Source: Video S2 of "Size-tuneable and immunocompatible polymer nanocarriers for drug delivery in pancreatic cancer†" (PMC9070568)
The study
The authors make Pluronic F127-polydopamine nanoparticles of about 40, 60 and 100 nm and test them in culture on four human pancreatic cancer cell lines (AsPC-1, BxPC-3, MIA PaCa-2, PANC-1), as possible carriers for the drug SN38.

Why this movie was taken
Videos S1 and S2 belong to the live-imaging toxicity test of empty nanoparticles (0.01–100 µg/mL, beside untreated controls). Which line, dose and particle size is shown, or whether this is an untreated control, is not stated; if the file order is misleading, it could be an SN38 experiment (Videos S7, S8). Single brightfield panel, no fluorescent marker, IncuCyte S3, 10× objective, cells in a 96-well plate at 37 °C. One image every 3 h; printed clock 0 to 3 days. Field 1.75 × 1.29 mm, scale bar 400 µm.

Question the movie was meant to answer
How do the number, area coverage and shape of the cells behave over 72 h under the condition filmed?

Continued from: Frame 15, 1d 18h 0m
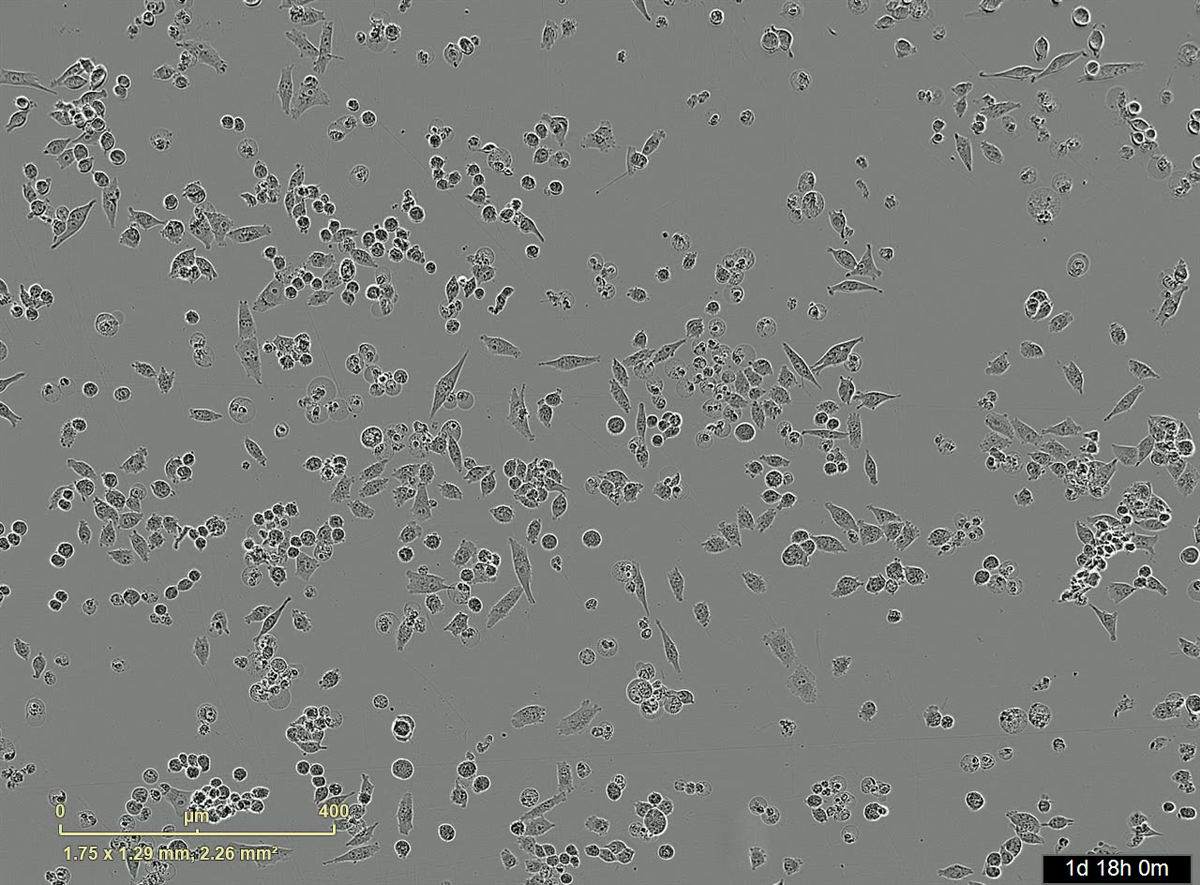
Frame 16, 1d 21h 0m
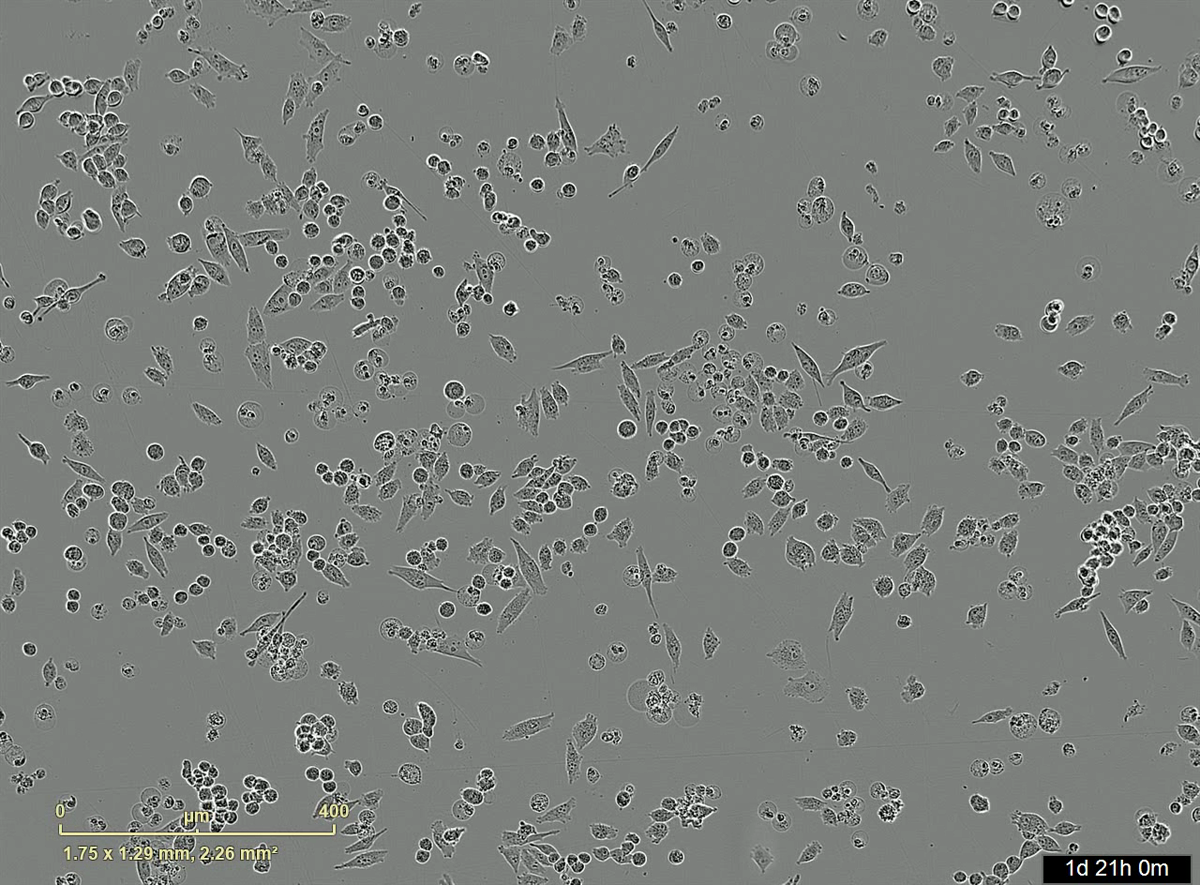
The cells are still regaining adhesion and clustering after rounding, while volume control fails in others. At the left, two well-separated compact round cells both balloon from about 25 to 35 µm, becoming pale envelopes around granular remnants. Swelling death therefore does not require contact with a dying neighbour, although a shared local stress remains possible. Probably the membrane becomes leaky and water enters. Below the central island, several members of a round cluster have swollen the same way, one to about 50 µm.

Left of the central island, a tight rounded cluster has opened into overlapping wedges, as expected if adhesions re-form and actin-driven spreading resumes. Farther below, a bubbling cluster has become a smooth rosette of about six cells, so that blebbing was survivable.

The dense rimmed body has resolved into several touching cells, favouring stacking over engulfment. The large sphere beside it is again one ragged cell, weakening my mitosis reading. The covered area again rises slightly, to between 31 and 32% of the field, ghosts included.

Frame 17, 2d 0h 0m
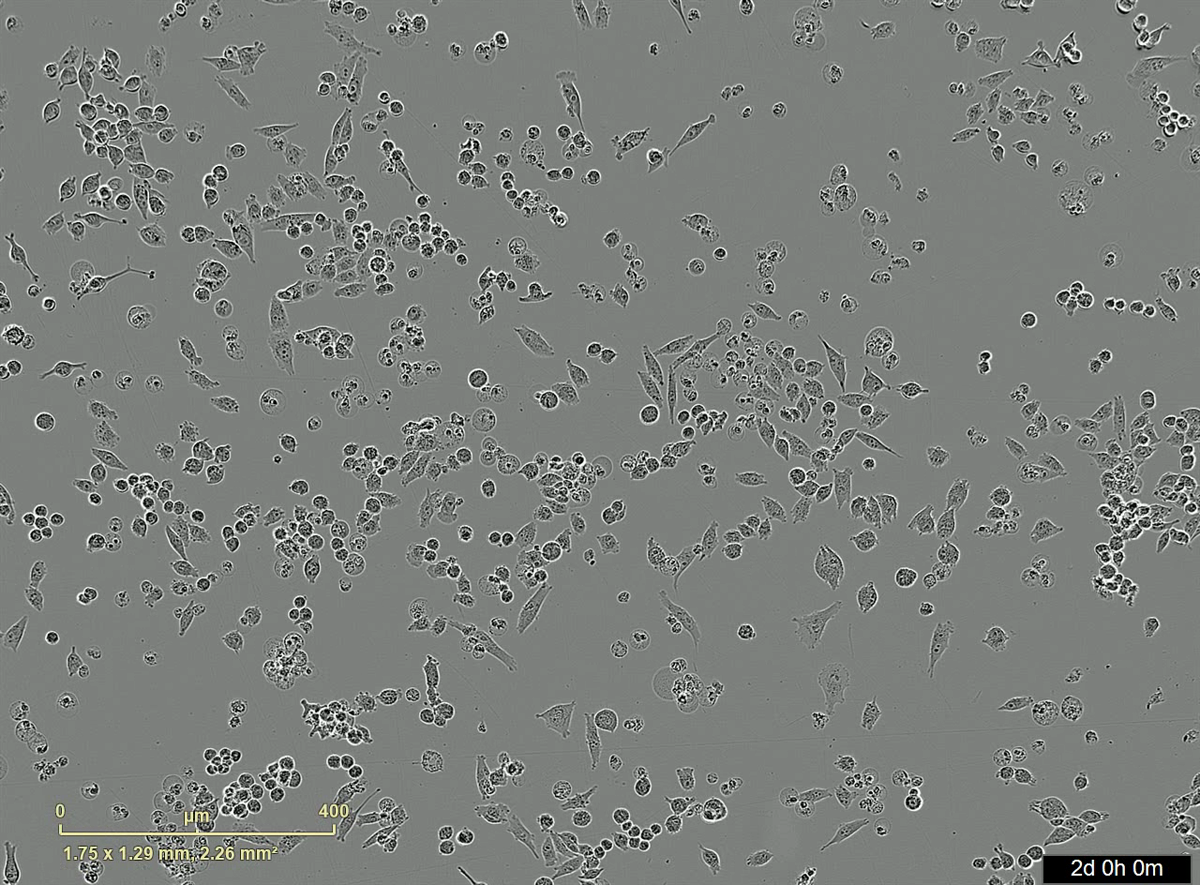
The cells are still dividing, and others fail from either a round or a spread state, so both growth and death feed turnover. In the upper left, two large round cells are each replaced by a touching pair of smaller ones. Farther below, an isolated smooth round cell gives way to two ragged, flattening cells on either side of its position, probably daughters already re-spreading within 3 h.

Beside the right of the central island, a broad spindle is replaced by a large granular sphere about 45 µm across. Left of the island, a round cell and its ragged neighbour also give way to pale, swollen bodies. A well-spread cell can therefore apparently round up and swell within 3 h, probably through membrane leakage and water entry.

The smooth rosette at lower left is ragged again; renewed blebbing or early spreading could explain this, so its recovery is less secure than I implied. Near the upper right, rounded cells have flattened into wedges. Growth still outweighs loss: the covered area has reached about 33% of the field, ghosts included, and ample surface is free.

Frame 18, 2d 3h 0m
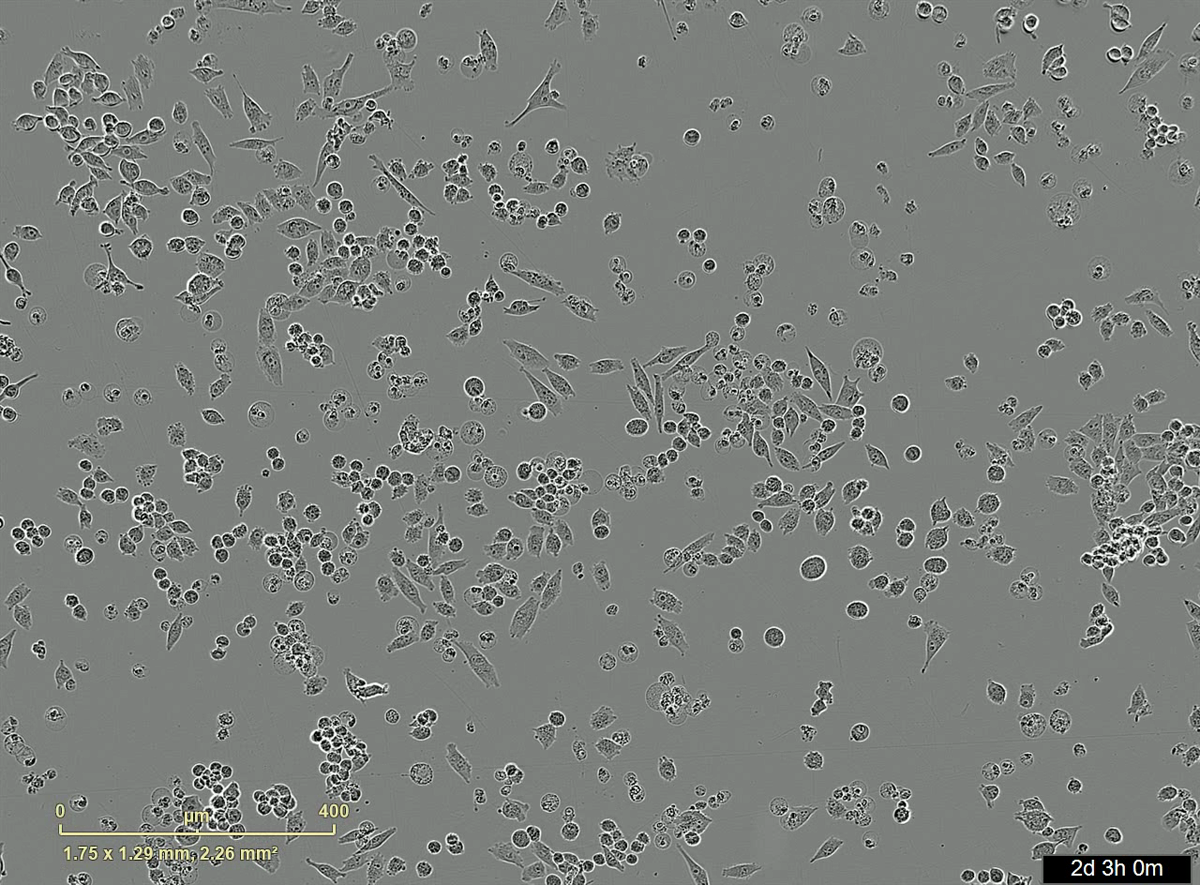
Several well-spread cells are rounding up together, probably to enter mitosis. Right of and below the central island, a large flat oval cell is replaced by a smooth sphere nearly 40 µm across, and ragged neighbours nearby have become bright-rimmed ovals. Cortical actomyosin tension and dismantled adhesions could produce this shape. Their crisp rims and lack of a pale envelope favour mitosis over swelling, but an earlier sphere like these became ragged again, so the next frames must decide. In the same area, an isolated round cell gives way to a touching, ragged pair, best explained by division.

Adhesion is recovering at the right-hand cluster, where the upper cells have flattened into a wedge-shaped sheet while the lower ones remain piled and rounded. The ragged rosette at lower left is now a larger group of smooth round cells, so blebbing was again survivable there. Older swollen ghosts persist unchanged, and the covered area keeps creeping up, to about 34% of the field.

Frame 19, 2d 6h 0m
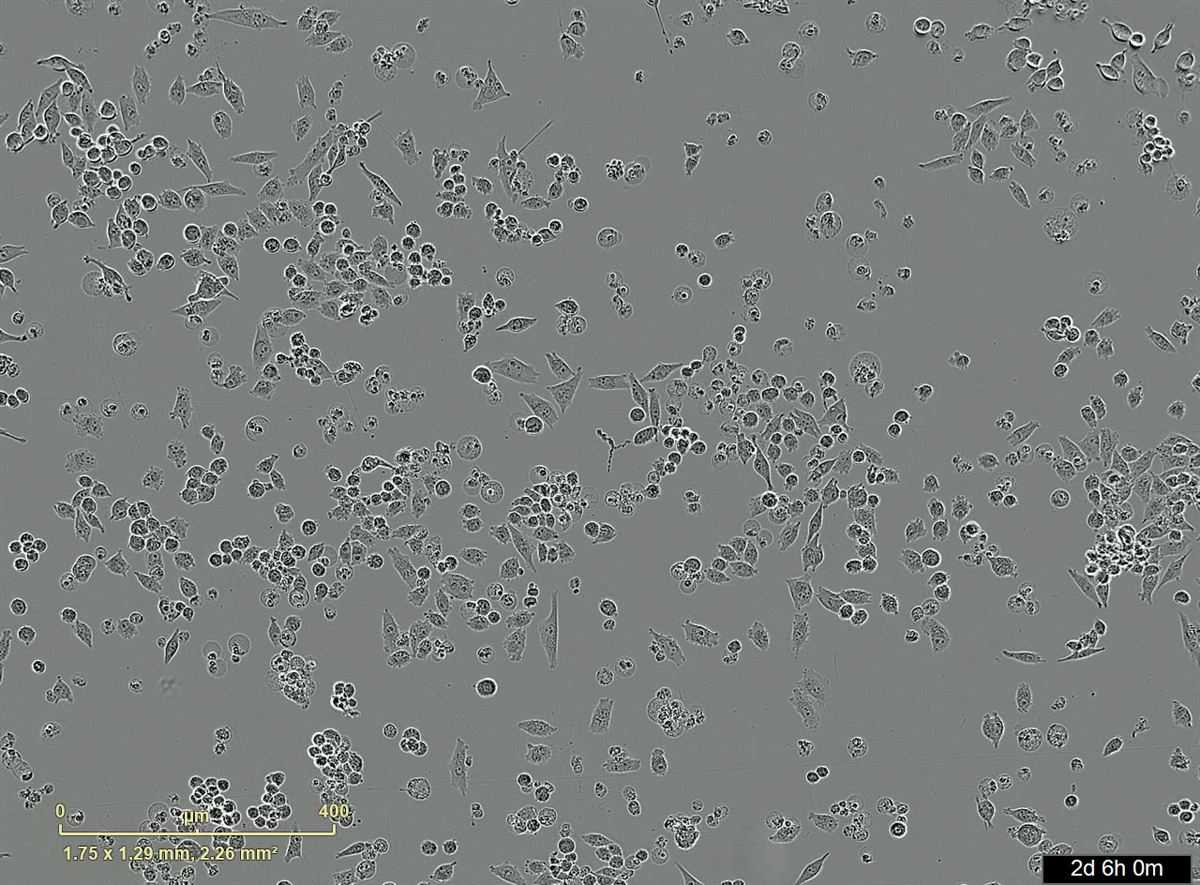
Most of the large spheres that formed together now appear to have finished dividing. Right of and below the central island, the nearly 40 µm sphere is gone and spindles and wedges occupy its surroundings. Two other smooth spheres below it have also given way to ragged or elongated cells, several in close pairs. No pale ghosts mark their positions, so this favours mitosis over swelling. Daughters probably re-formed adhesions and began spreading within 3 h, although exact sister pairs cannot be assigned because neighbours moved too.

At lower left, volume control has failed: small round cells have ballooned into pale envelopes with dense remnants at their edges, probably as leaking membrane lifted off shrunken cell bodies. Nearby, a bright, bent cell or pair is replaced by a tight cluster of about five round cells; division alone is unlikely to produce so many so quickly, so unfolding of stacked cells or migration may contribute. Spindles now extend from the lower edge of the right-hand cluster, whose core remains piled up.

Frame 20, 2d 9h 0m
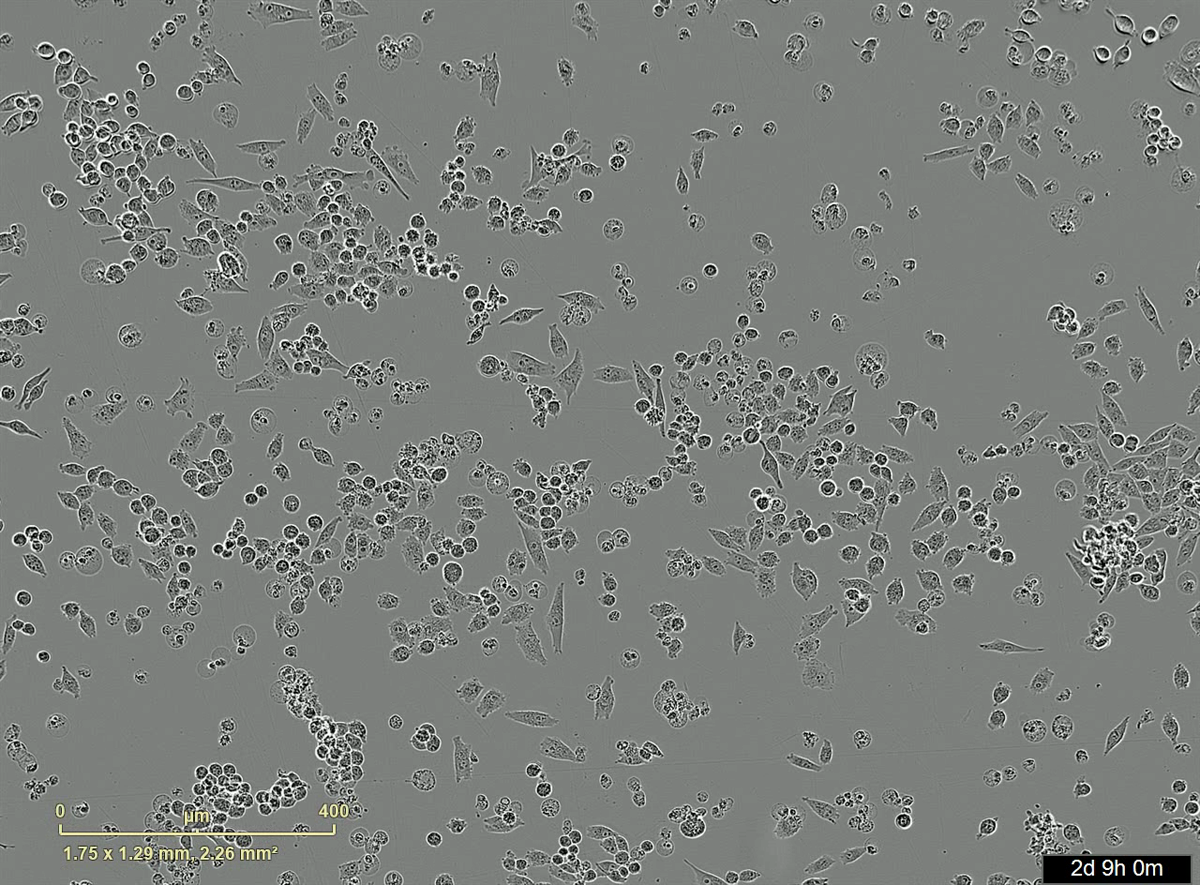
Compact spheres meet opposite fates within the same 3 h. Below the centre, an isolated bright sphere about 30 µm across is replaced by two ragged, flattening cells flanking its position, best explained by mitosis and daughters already re-spreading. Left of the central island, a similar sphere beside a broad spread cell instead becomes larger, paler and granular, probably losing volume control. A compact, bright shape therefore does not predict fate.

Division continues farther left, where a ragged cell gives way to a touching round pair. Nearby, two cells joined by a thin neck may be finishing cytokinesis, though a retracting tail could look the same. Beneath the bubbling cluster left of centre, rounded cells have flattened into broad wedges, so adhesions are re-forming.

The piled core of the right-hand cluster now bubbles strongly, as do previously smoother cells near the lower right corner. Membrane is probably lifting off a contracting cortex; recovery or death remains open.

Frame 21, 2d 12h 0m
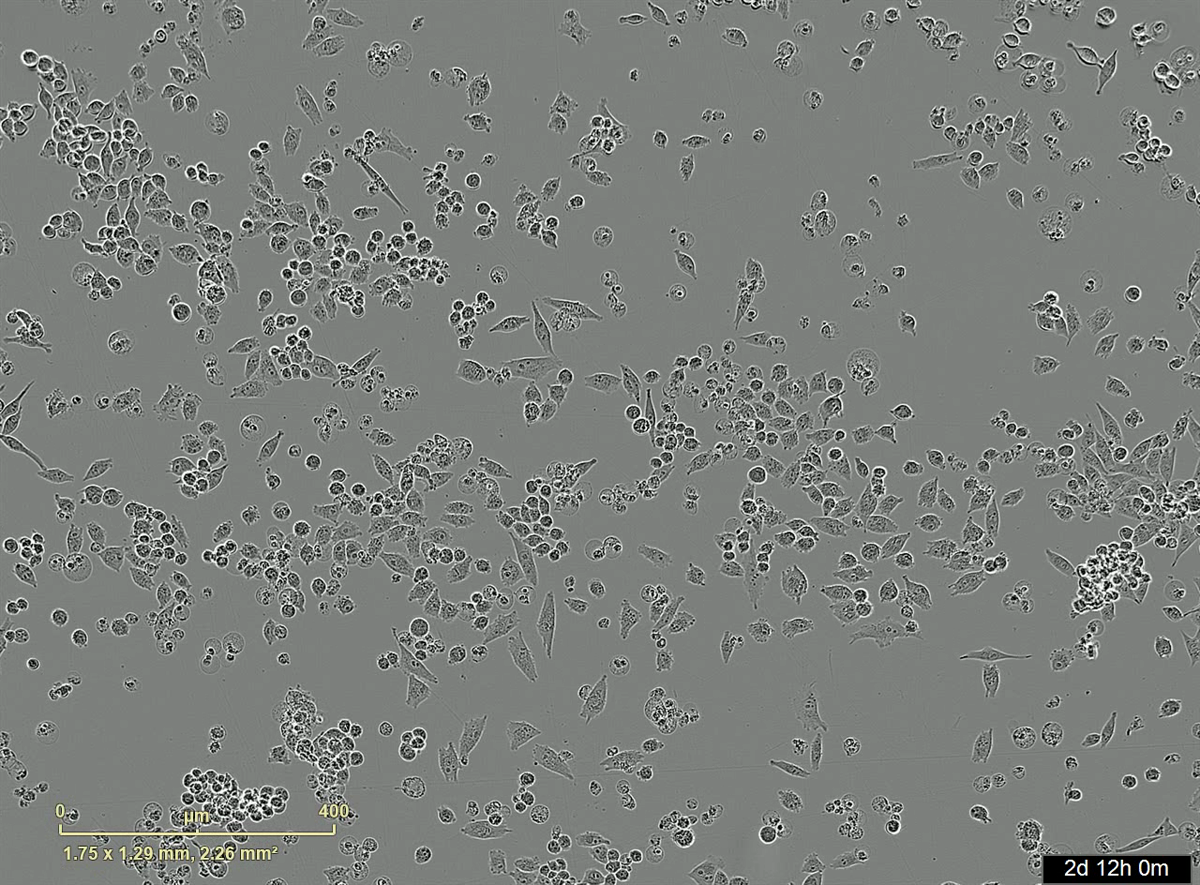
The piled core of the right-hand cluster has survived its blebbing: its tangled surface has resolved into a tight mound, about 110 µm wide, of distinct, smooth round cells. Probably the cortex has re-sealed to the membrane and the cells now hold to each other more firmly than to the plastic. Most spindles at the mound's lower edge are no longer visible, so they may have retracted into it or crawled away. Round cells at lower left have packed into a similar mound, so calling adhesion between neighbours simply weak was too general.

Spreading dominates outside the mounds. Right of and below the central island, rounded cells have flattened into wedges and spindles, and one ragged cell has thinned into a broad sheet about 100 µm across, probably by actin-driven protrusion. Its round companion stays on top or alongside. Older ghosts persist nearby, with no obvious new wave of swelling. The lower-right bubbling cluster remains granular, its fate open.

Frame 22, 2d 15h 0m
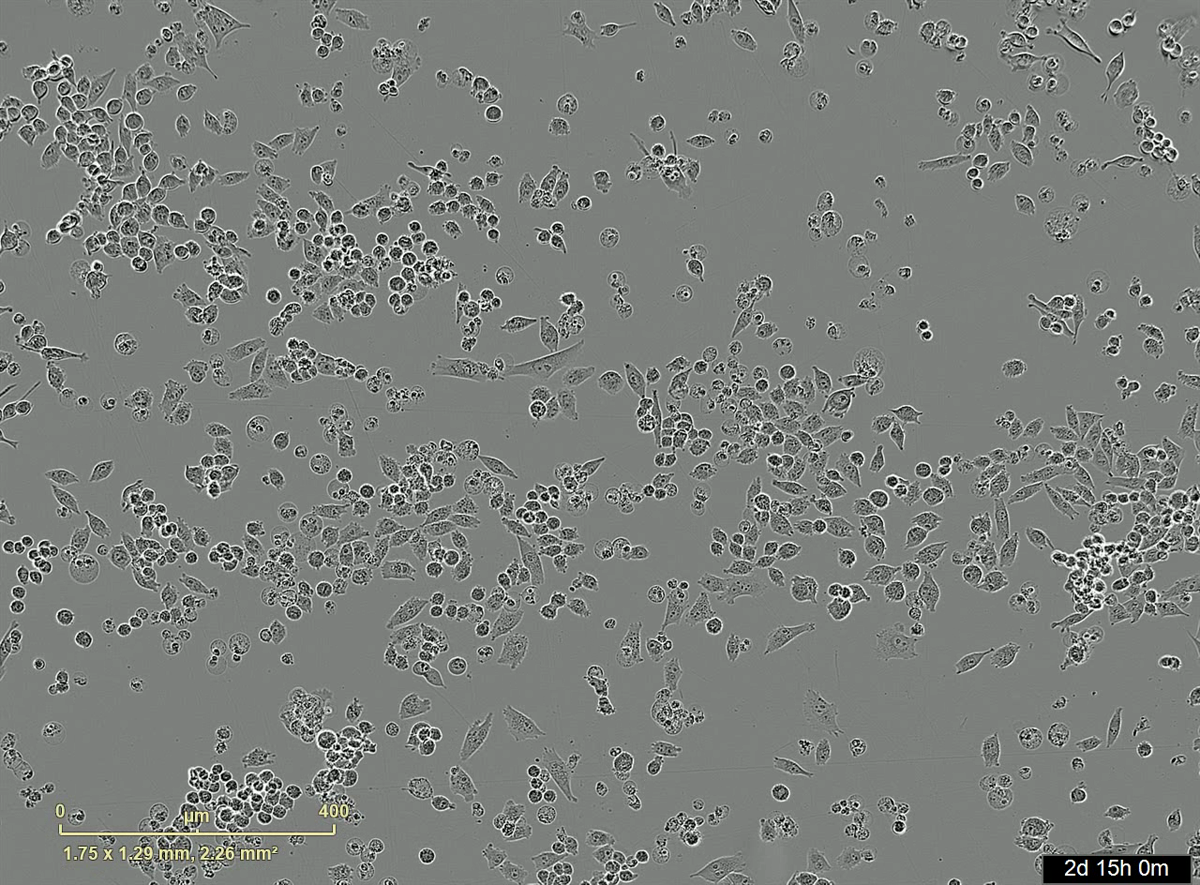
Division, adhesion and death all continue, with new swelling scattered over several places. Just left of the central island a compact round cell has become a pale, granular sphere of about 35 µm, and roughly 0.6 mm farther left at least three compact round cells about 25 µm across have ballooned in the same way. A further large granular sphere appears beside old ghosts at lower right. They probably lost membrane integrity and took in water. Losses this far apart argue against one spreading focus, while the cluster at the left still leaves room for local stress.

Living cells are still completing the cycle. Farther left, two large, touching round cells are replaced by separate spindles near their old position, probably daughters that spread and crawled apart. Above and to the right of the central island, an isolated ragged cell gives way to a touching round pair, best explained by division.

The tight right-hand mound has loosened, with spindles again at its lower edge. Its cohesion was therefore transient, and I overstated the cells' preference for each other over plastic. The broad sheet has drawn in to a star-shaped cell about 70 µm across.

